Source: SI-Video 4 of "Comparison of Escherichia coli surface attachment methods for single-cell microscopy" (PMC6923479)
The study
The authors immobilise Escherichia coli on cover glasses with different coatings (poly-L-lysine by three protocols, PEI, Cell-Tak, APTES) or on an agarose gel pad, and compare growth rate, cell size, division, internal pH and attachment quality.

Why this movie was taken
It is one of a set of seven time lapses, one per surface. Here the coating should be air-dried poly-L-lysine (PLL): solution dried on the coverslip for about 1.5 h, then rinsed with water. The strain is EK03 (K-12 MG1655 with a "sticky" flagella mutation and a pHluorin plasmid). Single phase-contrast panel, 100x objective; cells appear dark with a white halo, and no fluorescence is shown. Cells are in a flow chamber at 23 °C with fresh medium (probably MM9) supplied at 4 µl/min. Images every 5 min, 12 h in total. No clock or scale bar; the field is probably about 130 µm wide.

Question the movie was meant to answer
How do cells on this coated surface behave over 12 h, in attachment, growth and division?

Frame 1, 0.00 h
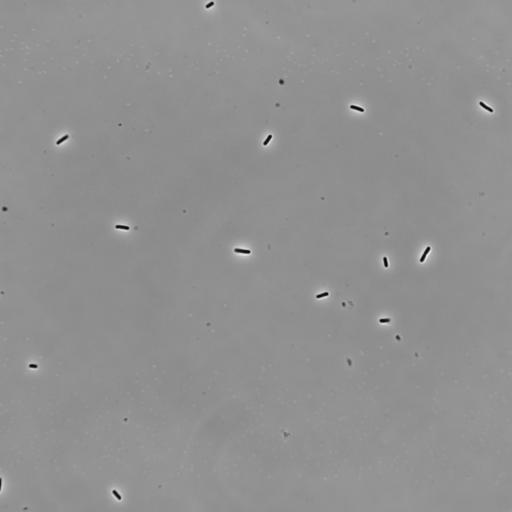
Each dark rod is a single *E. coli* cell, held where the negatively charged lipopolysaccharide of its outer membrane meets a positively charged polymer on the glass, most likely polyethylenimine (PEI) rather than polylysine. The strain's sticky flagella, too thin to see here, may add further anchoring. A growing rod inserts new peptidoglycan along its side wall, elongates at nearly constant width, then builds an FtsZ-guided septum at midcell and splits into two daughters. On a coating this creates a conflict: an elongating cell must slide over its attachment points or break them, and each daughter must bind new surface or be carried off by the flow. Polycations can also disturb bacterial membranes, so the 12 h test whether the cells stay attached and also whether they keep growing and dividing.

At the start, about 14 well-separated cells are attached, each sharp along its whole length and so lying flat on the glass. Their axes point in many directions, so flow has not aligned them. Lengths span roughly twofold, about 2 to 4 µm if the estimated scale holds, as expected of an unsynchronised population at different cell-cycle stages. The uniformly dark bodies suggest intact, dense cytoplasm, though one frame cannot show that they are growing. The wide spacing leaves open surface for any descendants.

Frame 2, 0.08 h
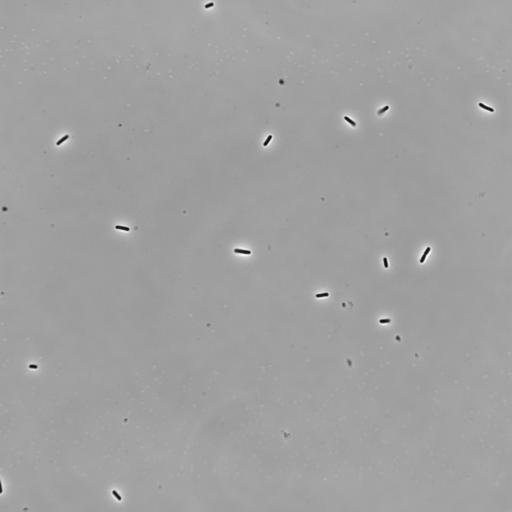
Attachment to the coating is already uneven: most cells hold their position, but a few are bound loosely enough to move. In the upper part of the field, one cell has left its place and two rods now lie nearby, raising the count to 15. This is not division, because each rod is nearly as long as the original and five minutes is too short for a daughter to regrow. More likely the original cell slid about 4 µm and turned while a second cell arrived from the medium, though two arrivals and one loss would look the same. One rod has a sharp pole and a blurred one, so it is probably held by one end while the other tilts off the glass.

Several cells that stayed put have pivoted slightly, suggesting only one or a few firm contacts; lying flat at the start therefore did not mean firm anchoring along the whole length. Any elongation is too small to resolve yet.

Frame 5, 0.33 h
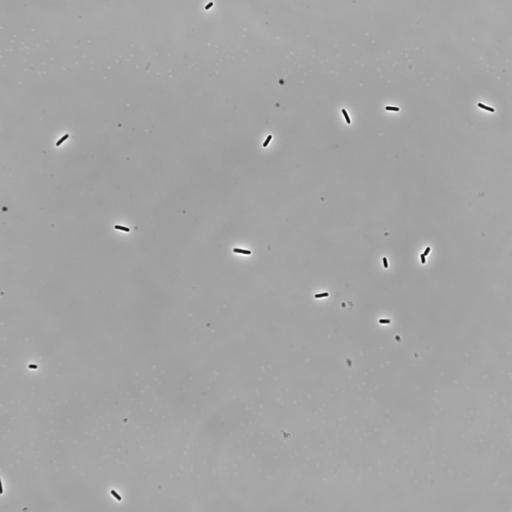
One attached cell has finished dividing, so at least this cell can complete its cycle on the coating. The longest rod, near the right side, was already slightly constricted at midcell in the first frame; by 0.33 h it is two half-length daughters, still touching at their new poles but bent at an angle, bringing the count to 16. FtsZ-guided septation was therefore under way at the start, and the sudden kink suggests that the last shared wall has been cut, removing the rigid link. One daughter keeps the mother's axis while its sister swings, so they probably inherited unequal surface contacts.

The half-tilted rod now lies flat and sharp, showing that loose cells can gain contact, yet it still turns. Its neighbour swings one way and then partly back, and the uppermost cell has pivoted too. This back-and-forth does not fit steady pushing by flow. Thermal wobble about a few anchors would give it, and so could a flagellar motor turning the body against a flagellum stuck to the glass; one image every five minutes cannot tell these apart. No cell detaches, and elongation elsewhere remains marginal.

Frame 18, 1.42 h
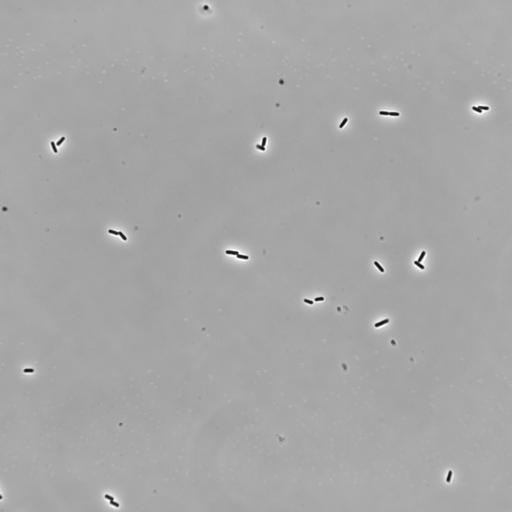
The attached cells are now clearly growing and dividing, so the coating is not blocking either process early on. Eight rods have split since 0.33 h, and another is deeply pinched at midcell, raising the count to about 24. Rods that have not yet divided lengthened by roughly a third in 1.1 h, implying a doubling time of about 2.5 to 3 h, plausible at 23 °C in minimal medium.

Separation repeats the earlier pattern. While the septum forms, mother cells stay straight or bend only slightly; daughters then kink into a V, slide alongside each other or, in one case, separate fully. Cutting the shared wall probably lets each daughter pivot on its own few anchors. In other *E. coli*, how daughters arrange themselves depends on how strongly they grip the surface beneath (PMC2818839).

Attachment fails most clearly in the swivelling upper cell: after division only one daughter remains, so its sister probably inherited too little contact and washed away. The uppermost cell has become a round, dark spot, probably a rod standing on one pole. A new cell had already settled near the lower right before that loss, so it is not the lost daughter.

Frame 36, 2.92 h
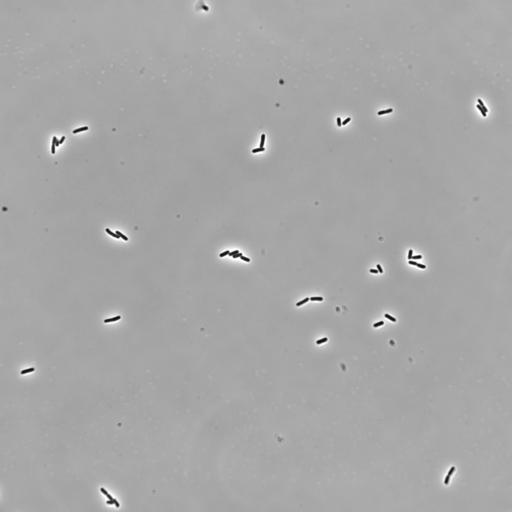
The attached cells are entering a second round of division on the coating, while attachment keeps failing one cell at a time. The count rises from about 24 to about 35. The central pair has become a chain of four, and several other rods split, many after 2.42 h. Undivided cells lengthened roughly 1.4- to 1.6-fold in 1.5 h, so doubling takes about 2 to 3 h, with no clear slowing.

Separation is again the weak moment. The deeply pinched upper cell divided by 1.50 h; one daughter swung and tilted out of focus, lay flat again beside its sister, then vanished by 2.00 h. A daughter in the right-hand cluster also tilted after birth but settled back, so new cells probably pass through a loosely held phase that can end either way.

Three colonists arrived from the medium; one, first seen below centre at about 2.00 h, could be the lost daughter resettling. The newcomer at upper left swivels repeatedly, suggesting few anchors. By 2.92 h the far upper-right pair has swung round together, so these sisters probably hold each other, perhaps through sticky flagella, better than they hold the glass.

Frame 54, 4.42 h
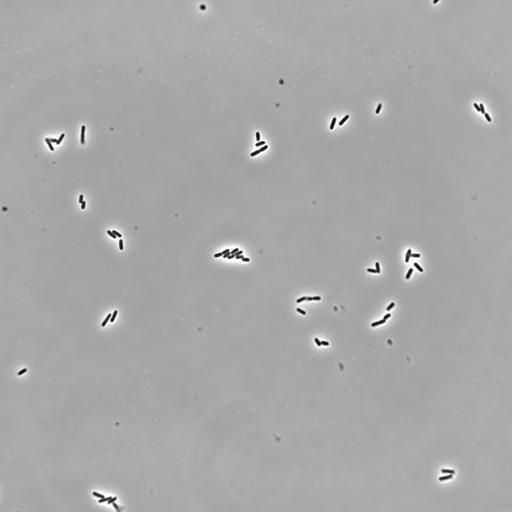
Most of the attached population completes another round of division with no sign that the coating is slowing it. The count rises from about 35 to a little over 50, and rods that have not divided are roughly 1.4 times longer, again a doubling time of about 3 h. The central chain becomes a compact stack of about eight, as sisters slide alongside each other rather than spread, so cell-cell contact probably helps hold them.

Birth is still when cells are lost. Two isolated rods, one upper right and one lower left, each keep only one daughter after splitting; at lower left both are still attached at 4.08 h and one is gone by 4.25 h. Elsewhere a daughter stands on its pole after division and then lies flat again. The uppermost cell lies down by 3.67 h and is round again by 4.42 h, supporting the earlier idea of a rod held by one pole.

New arrivals differ too: one visitor leaves within half an hour, while another settles by 3.75 h and has divided by 4.42 h.

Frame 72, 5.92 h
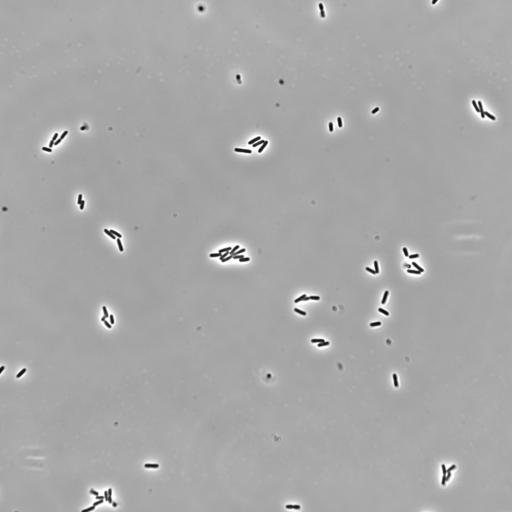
The attached cells keep growing and dividing, but more of this growth is now lost to the medium. The count rises only from a little over 50 to about 65-70, and about seven of these are newcomers. Undivided rods still lengthen roughly 1.3- to 1.5-fold, so detachment, more than slower growth, probably limits the gain.

The clearest losses are in the three separate rods at upper right: each elongates, divides after 5.42 h and keeps one short daughter. The long upper-left colonist had already gone the same way by 5.08 h, leaving one tilted cell. A daughter also disappears from the right-hand chain by 5.08 h, when a newcomer settles nearby; the two could be the same cell.

Tilting remains reversible: three cells in different groups stand on end, then lie flat by 5.17 h. The central stack stays together as its rods lengthen, again suggesting that neighbours help hold one another. Shed daughters may be reseeding the surface, though arrivals from upstream are equally possible.

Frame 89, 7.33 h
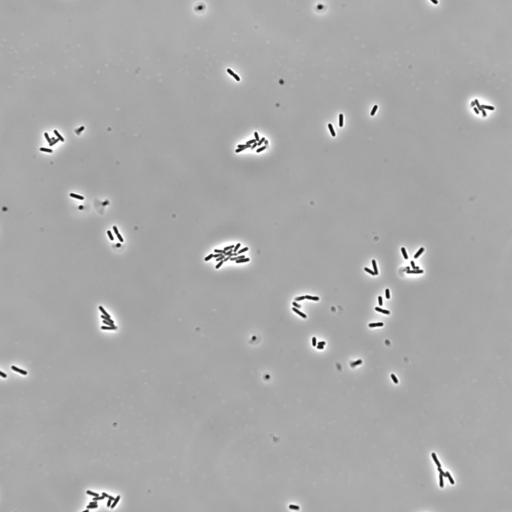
The attached cells still grow and divide steadily, but whether a colony expands now depends on how many daughters it keeps. The count rises from about 65-70 to about 85-95. Undivided cells at upper right lengthen roughly 1.25- to 1.5-fold in 1.4 h, a doubling time of about 2.5 to 4 h, so growth has not clearly slowed. The central stack divides mostly after 6.83 h, reaching about 13 cells with little loss. By contrast, the trio to its left divides yet still numbers three, one on end.

Isolated cells remain the most vulnerable. Two rods, at lower right and the bottom edge, each keep one short daughter. The lone rod that had landed near the lower-left clump by 5.92 h is gone by 6.17 h, so even a cell lying flat and in focus may be held only briefly.

Tilting can last through growth: the long-upright cell below centre lies flat by 6.83 h, apparently divides by 7.08 h, then leaves one upright cell. At left, a tilted newcomer with a fan-shaped blur swings about one polar anchor, driven by thermal motion or perhaps by a flagellar motor. Another visitor leaves within half an hour.

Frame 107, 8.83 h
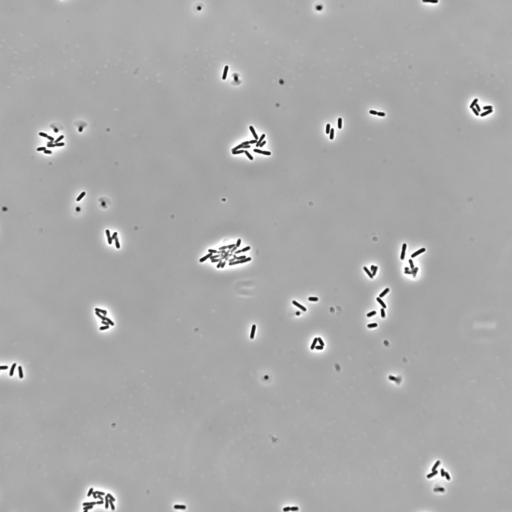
The attached population still divides, but its net growth is set by what stays on the coating: the count rises only from about 90 to roughly 100-110. The sharpest loss is in the group right of the central stack, which holds six or seven cells in two short chains at 7.83 h and only three by 8.00 h. Most of one chain leaves within five minutes and more follow, so these members were probably held by each other more than by the glass, and clumping can make several cells leave together. Of the survivors, one short cell lies firmly in place, while the other two swing, stand on end by 8.17 h and partly lie down again. The central stack, with more neighbours and probably more anchors, grows to between 16 and 20.

Isolation does not doom both daughters. The left-edge rod keeps both after dividing by 7.83 h. At upper centre, both daughters stand on end by 7.58 h and lie flat about an hour later, so one polar contact can hold a newborn that long. In the upper-right trio, one rod keeps both daughters and its neighbour only one.

Faint streaks in the medium are probably drifting cells, a possible source of newcomers such as the rod that settles at the bottom edge.

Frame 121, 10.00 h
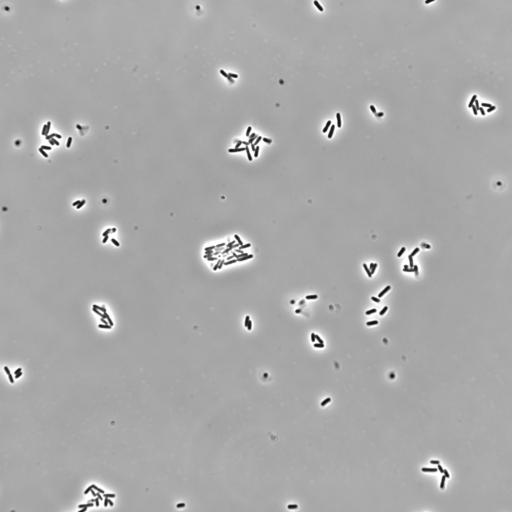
The attached cells still grow and divide at about their earlier pace, and more daughters stay this time, so the count rises from about 100-110 to roughly 115-130. In the upper-right trio, three undivided rods lengthen 1.25- to 1.4-fold in 1.2 h, implying a doubling time near 3 h after ten hours on the coating.

Two neighbouring rods left of the central stack divide one after the other between 9.2 and 9.5 h. All four daughters remain, though one stands on end. The lone rod below centre bends by 9.58 h, folds into a V and then lies as two cells side by side, suggesting that the sisters hold each other.

Even the central stack, now a little over 20 cells, is not fully secure: one cell at its left end separates by 9.58 h, swings, and is gone by 10.00 h. Its outer members likely have fewer neighbours to hold them. At the bottom edge, two separate rods each lose a daughter, one by 9.00 h and the other by 9.67 h.

Of the two cells standing near the top edge, the right-hand one lies flat by 9.58 h while the other stays on its pole. A newcomer below centre goes from tilted to flat within ten minutes.

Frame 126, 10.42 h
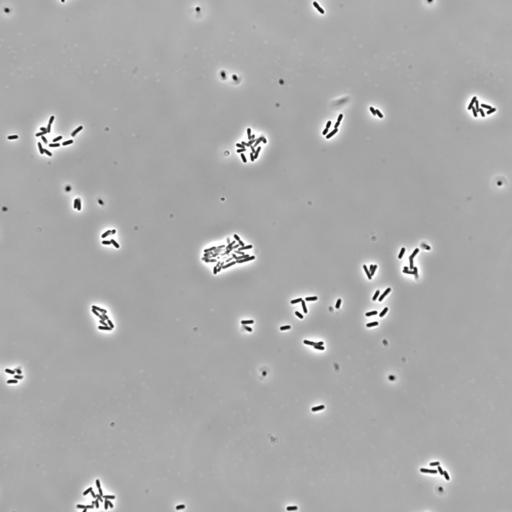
The attached cells are still dividing, but most of the movement in these 25 minutes comes from weakly anchored cells. Two of the three long rods in the upper-right trio reach separation almost together, leaving short cells end to end with a slight kink, as expected of sisters cut but still touching. At the left edge, the long rod splits by 10.17 h; one daughter stands up, then lies flat by 10.25 h, and both remain.

Tilting can be rapid and repeated. A rod beside the upper-left cluster alternates between flat and raised in successive frames, and the outermost cell at lower right does much the same, ending on its pole. Each is probably hinged at one polar anchor. At upper centre, a blurred third cell disappears by 10.17 h, and its two companions are both upright by 10.25 h.

Other cells gain contact: raised rods below centre lie flat beside new arrivals. The central stack barely changes, and the count rises modestly, to perhaps 120–130.

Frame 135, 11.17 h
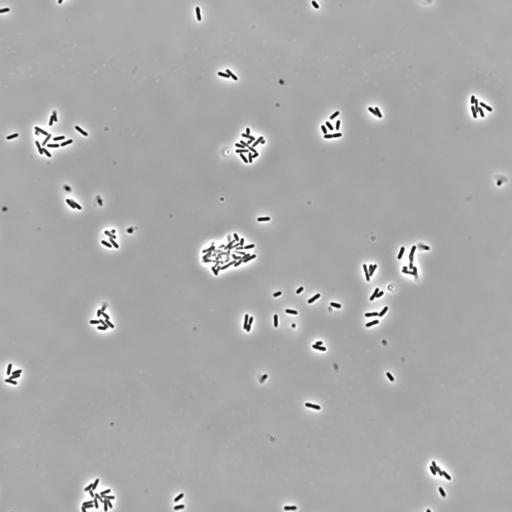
The population still divides after eleven hours on the coating, but how firmly daughters are held varies greatly between neighbouring sites. In the upper-right trio, the third rod now splits too and all six daughters remain, spread into a loose ring; earlier the same site kept only one daughter per rod. By contrast, the topmost rod at upper right divides by 10.83 h and leaves one short cell. A long rod in the right-hand chain divides by 11.00 h: one daughter stays flat, and a ring-shaped, out-of-focus cell appears beside it in the same frame and stays there. That is probably its sister, lifted off the glass but still tethered, so vanishing from focus need not mean leaving. Because one site can both lose and keep daughters, retention probably depends on each newborn's own contacts as well as on the local coating.

The loose cells below centre shift and turn almost every frame, yet mostly stay nearby, suggesting weak anchors that break and reform. The side-by-side pair next to them swings about a quarter turn together by 10.50 h, then holds, again as if the sisters grip each other.

Attachment can also be quick: a newcomer above the central stack, present by 10.58 h, keeps its position and axis thereafter. The central stack grows modestly, and the total is perhaps 140-150.

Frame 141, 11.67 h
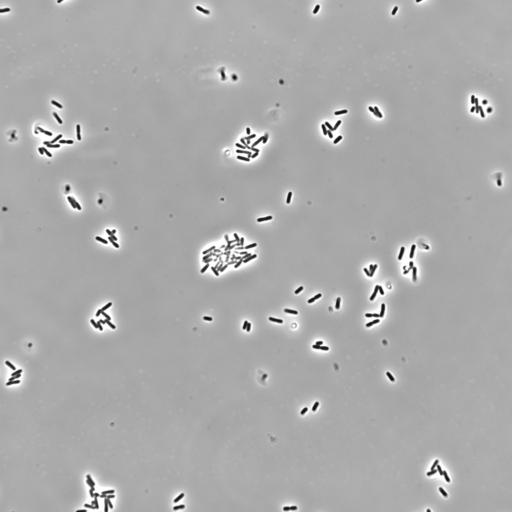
The population keeps dividing, but losses now offset most of the births: the total edges up by only about 5 per cent in half an hour, to about 145-155, where unhindered growth would add 12 to 15 per cent. Losses reach even the side-by-side sisters: one rod is short by 11.25 h and its partner by 11.67 h, so each probably divided and kept one daughter. Their grip on each other did not secure the newborns. By contrast, the lone rod toward the bottom divides by 11.58 h and keeps both daughters, which then swing apart, and all six cells of the upper-right group remain.

In the far upper-right group, a long rod gives way to two cells on end by 11.50 h, probably sisters, each held by one pole. The upper-centre pair goes from flat to raised again.

A short, loose cell appears at successive positions between the central stack and the left-hand group, shifting mostly leftward until 11.58 h, then back. If it is one cell, flow alone does not explain the reversal, and its anchors must break and reform within minutes; several short-lived visitors, perhaps shed daughters, would look similar.

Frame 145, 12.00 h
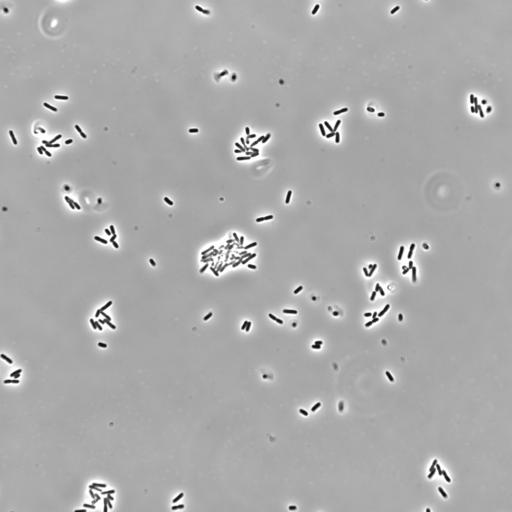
After twelve hours the attached cells still divide, yet separation remains the step at which the coating loses them. The long pinched rod below centre persists until 11.83 h, then leaves only one upright cell, and nearby the longer cell of a stacked pair is cut to a short remnant by 12.00 h. The pinched rod at the bottom edge keeps one short daughter by 11.83 h. In the right-hand group, by contrast, a rod splits at about 11.92 h and its daughters seem to stay.

Arrivals offset these losses: at least four short cells settle on open glass, most near the left and central groups. They could be shed daughters or come from upstream. At lower left, a protruding chain folds back into its clump by 11.92 h, so those cells probably hold each other more than the glass.

The net rise, from 14 to roughly 150-170 including newcomers, is about three and a half doublings. Lengthening at 2.5-3 h per doubling would give four to five, so detachment, not arrested growth, probably accounts for most of the shortfall.

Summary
*E. coli* cells held on the coated glass grew by elongating, divided at midcell, and then either re-anchored or lost their newborn daughters. About 14 flat, scattered rods were present at 0.00 h. The first split by 0.33 h and eight more by 1.42 h, the daughters often kinking into a V or sliding alongside each other, presumably once the shared wall was cut. Undivided rods kept lengthening at a rate implying a doubling time of roughly 2.5 to 3 h, still near 3 h at about 10 h.

Attachment was less dependable. Cells pivoted from the first minutes, stood on one pole and lay flat again, and many isolated rods kept only one daughter. One group fell from six or seven cells to three between 7.83 and 8.00 h, while newcomers settled throughout. The best-retained lineage, the central stack, went from one cell to about 8 by 4.42 h, 13 by 7.33 h and about 30 by the end. Total numbers reached about 65-70 at 5.92 h and roughly 150-170 at 12.00 h, including newcomers.

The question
The movie answers this partly. Growth and division are clear: cells elongate and divide from the first hour to the last, with no obvious slowing (1.42, 7.33 and 10.42 h). Attachment is clearly incomplete: most founding sites stay occupied, but cells swivel, tilt and leave, especially at birth (2.00, 5.42-5.92, 7.83-8.00 and 11.83 h). The net gain is about three and a half doublings, where the lengthening rate predicts four to five, so detachment probably explains most of the gap. The central stack, which lost few cells, made nearly five.

Exact loss rates remain uncertain because lost cells and arrivals cannot be matched, and some vanished cells may only be tethered out of focus. The coating is most likely PEI rather than air-dried polylysine, judging from the order of the movies in the set. In what is probably the gel-pad movie, colonies stay compact, consistent with weak anchoring on the coating being what lets daughters go here. These movies cannot rank the surfaces rigorously or reveal internal pH.

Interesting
1. Birth is the weak step: one daughter often stays while its sister leaves. Anchors may be unevenly inherited; in other *E. coli* under flow, the old pole holds the surface more firmly than the new one (PMC11263347). I am confident of the pattern but not that pole age causes it here. Tracking pole age and imaging labelled flagella or surface contacts at division would test it.

2. Neighbours may hold one another. The central stack lost few cells and some sisters swung as pairs, yet one group lost half its members within minutes, so cohesion could retain cells or remove them in groups. I am moderately sure of cohesion; sticky flagella are a guess. Comparing strains without flagellin, at several flow rates, would test this.

3. Cells can stand on one pole for up to about an hour or more and then lie flat, which suggests that one polar contact suffices and that adhesion can recover. I am fairly sure of the tilting, but not whether thermal motion or a flagellar motor turning against a stuck filament drives the swinging, nor whether upright cells grow normally or shed their free-pole daughter. Fast imaging of single upright cells, with and without working motors, would settle the first point, and Z-stacks with a membrane dye the second.

